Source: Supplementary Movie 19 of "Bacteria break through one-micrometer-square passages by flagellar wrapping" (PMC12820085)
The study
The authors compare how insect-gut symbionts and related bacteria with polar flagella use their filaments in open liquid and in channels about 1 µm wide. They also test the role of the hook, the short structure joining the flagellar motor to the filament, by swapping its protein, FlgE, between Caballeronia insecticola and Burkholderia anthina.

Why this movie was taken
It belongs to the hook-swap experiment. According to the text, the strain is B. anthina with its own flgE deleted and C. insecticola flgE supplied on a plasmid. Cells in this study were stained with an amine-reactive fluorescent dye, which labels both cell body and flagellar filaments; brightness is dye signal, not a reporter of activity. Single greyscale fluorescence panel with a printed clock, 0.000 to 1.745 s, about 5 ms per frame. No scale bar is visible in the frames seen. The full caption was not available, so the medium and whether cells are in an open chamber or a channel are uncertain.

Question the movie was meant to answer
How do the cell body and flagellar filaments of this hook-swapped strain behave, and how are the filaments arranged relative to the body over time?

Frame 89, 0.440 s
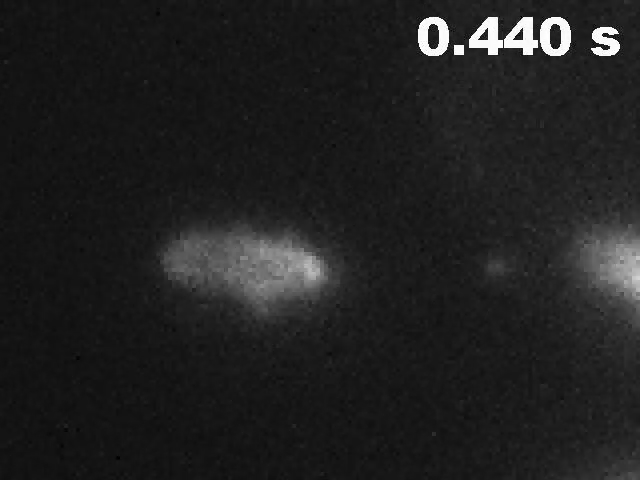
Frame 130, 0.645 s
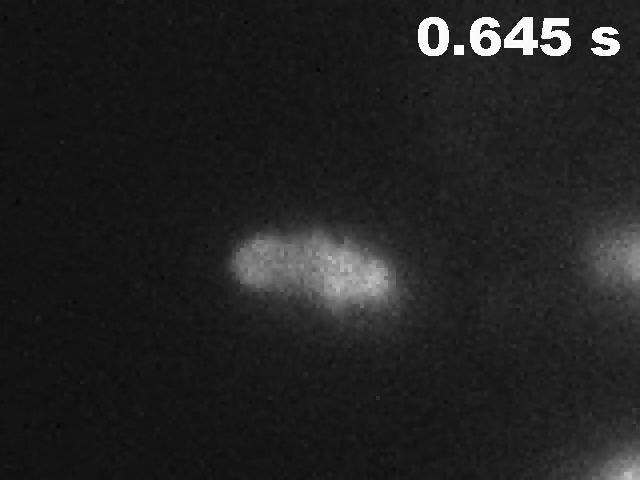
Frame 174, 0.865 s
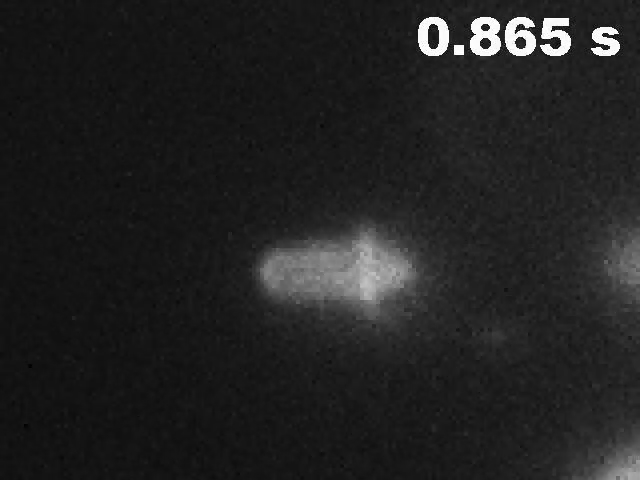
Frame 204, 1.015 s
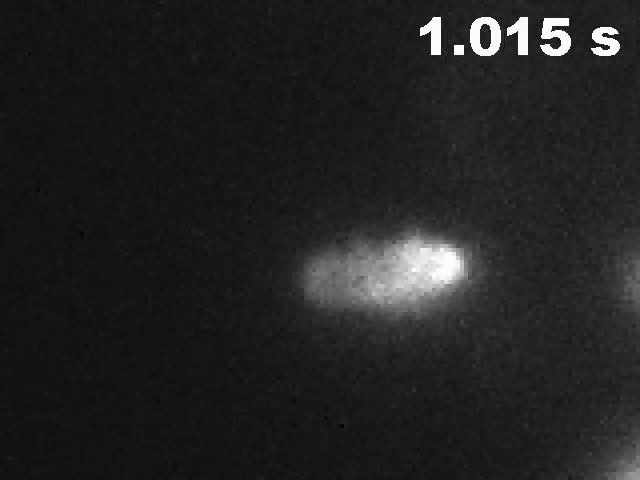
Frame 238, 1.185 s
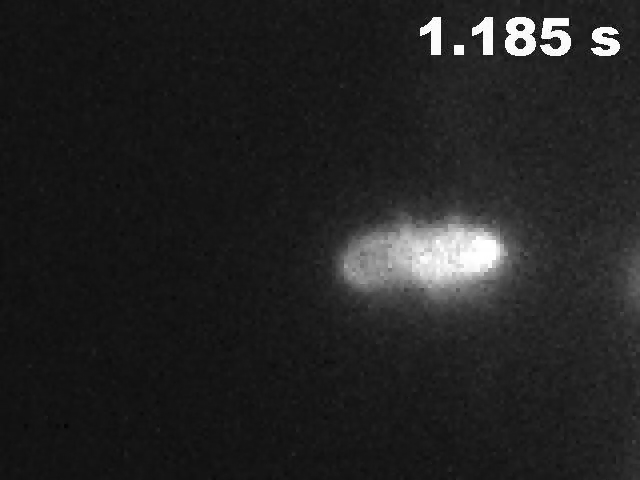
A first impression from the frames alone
Swimming nearly stalls as the rearward crest train disappears from mid-body. Seen: speed falls from about two to about 0.3-0.5 body lengths per second near 0.67-0.78 s with no shortening of the body. The last crests pass mid-body by about 0.70 s, and projections then shift back and forth on the front third. Inference: this may be an aborted unwrapping, in which part of the bundle loosens or draws forward and then rewraps. A brief drop in motor torque, or one filament leaving the bundle, would also fit. If it is an aborted unwrapping, it suggests what holds the wrapped state.

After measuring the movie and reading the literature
Wrapped tail retreats forward; swimming briefly nearly stalls
In one swimming bacterium with its tail wrapped round its body, the wrap drew up to the leading end while still turning and later stretched back; the cell nearly stalled for about 0.15 s during the first half of this, but swam normally during the second half, so the retreat alone does not explain the stall.

Two things argue against the finding's simplest reading and come first. The cell has two spells with its filament signal confined to the front, and only one of the two includes a stall. Within that spell, speed returns to 5.35 um/s while mid-body signal is still as low as during the stall. The tests that would settle cause, a second cell of the strain and the sense of motor rotation, cannot be run: S19 is the strain's only movie, and a flat projection does not give rotation sense.

The observation itself stands. A B. anthina cell carrying the C. insecticola hook protein swims with its filament wrapped back from the leading pole, at about 5.5-5.8 um/s. In frames 137-168 it slows to about 1.9 um/s, the slowest stretch of the movie, with no shortening. Crests that had run rearward over mid-body disappear there and zigzag on the front third until about frame 195, then extend back. Mid-body fluctuation falls by more than half and front fluctuation rises by about 70%. At frames 173-180 a bright collar crosses the body, like the simulated incomplete wrapping in Fig. S9c.

Crests keep turning at 13-14 Hz, so the motor did not stop. Body wobble slows modestly, from 4.4 to about 3.6 Hz, but the decline begins earlier and outlasts the stall, so a modest torque fall is neither shown nor excluded. Speed does not follow crest loss: it falls slightly first and recovers earlier. One wild-type C. insecticola cell with a front-half wrap swims steadily at 3.7-5.1 um/s.

A true unwrapping, seen once in P. norimbergensis, makes a ring off the pole and then a trailing filament. Neither appears here. I therefore keep 'reversible forward retreat of the wrap' as seen and probable, 'retreat takes away thrust' as one possible cause, and 'aborted unwrapping' as unlikely but open.

The source paper says only that this strain wraps infrequently, perhaps because its hook is too soft. It reports rings and incomplete wrapping in wild-type B. anthina and stiff-hook simulations (Figs 3, S6, S9), not a retreat from an existing wrap. Halts while wrapped are known in P. putida and put down to motor stops. What is left is one event in one cell, a new case of known behaviour. Whether the swapped hook is responsible is untested.

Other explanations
1. Modest fall in motor torque (about 25%). For: wobble slows from 4.4 Hz (frames 20-75) to 3.8 (75-135), 3.6 (135-168) and 3.5 (135-195), then 3.9; lateral wobble 2.95 Hz in the stall versus 4.2 and 3.75 before. Against: the decline starts before the stall, does not recover with speed at frame 168, rests on one or two cycles, and crests keep 13-14 Hz. A full stop is excluded.

2. Brief reversal, i.e. aborted unwrapping (about 15%). A complete unwrapping in P. norimbergensis (1 cell, S9 frames 183-198) shows a ring off the pole, then a trailing filament; neither is seen here. Sense of rotation cannot be read from a projected flank signal, so reversal is not excluded.

3. Pitch or focus (about 15%). Rear pole slightly sharper (0.073 versus 0.064), sides slightly softer (0.0445 versus 0.047), length slightly greater. Pitch large enough to cut speed by two thirds should shorten the body; it does not.

4. One filament leaving the bundle, or contact with glass or polymer (about 10%). Neither is visible, neither excluded.

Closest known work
PMC12820085 (source, passages and Figs 3, 4, S6, S8, S9 opened) is nearest: ring or incomplete wrapping in wild-type B. anthina and stiff-hook simulations. Same: filament gathered near the flagellated end. Different: reported as the outcome of wrapping, not as a temporary retreat from an existing wrap in the swapped-hook strain.
PMC5711944 (passages opened; Pseudomonas putida): halts in all modes including wrapped, attributed to motor stops. Different: here crests keep turning.
PMC9021275 (passages opened; model): torque and hook stiffness decide wrapping or pulling; very soft hooks near threshold take long to settle. No retreat and return in the passages read.
PMC6158295 and PMC13188907: search abstracts only, not opened.
Left as new: one recorded retreat and re-extension of a wrapped filament with rotation continuing, and its loose relation to speed.

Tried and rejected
Motor fully stopped: rejected (crests 13-14 Hz). Tracking error from front brightening: rear pole, midpoint, centroid and rear edge agree. Retreat as sufficient cause of the stall: rejected by a check (stall in 1 of 2 episodes) and by the S9 cell. Mid-body signal as general driver of speed: r = 0.54 but 0.37 without the stall, and better at negative lags, where speed leads by 8-20 frames (0.73-0.75), so crest loss does not lead speed.

Other results against: front-weighted brightness in frames 40-60 equals the stall's with normal speed; the 50% speed threshold also flags frames 257-280, with mid-body crests present, though that uses horizontal speed while the body is steeply turned; speed dips again at 182-195; 'steady total light' is only approximate because illumination rises along the track (57 to 79); late baseline with a full wrap is only about 3.6 um/s.

Fixed-threshold tracking discarded; template shift failed; S12 too coarse.

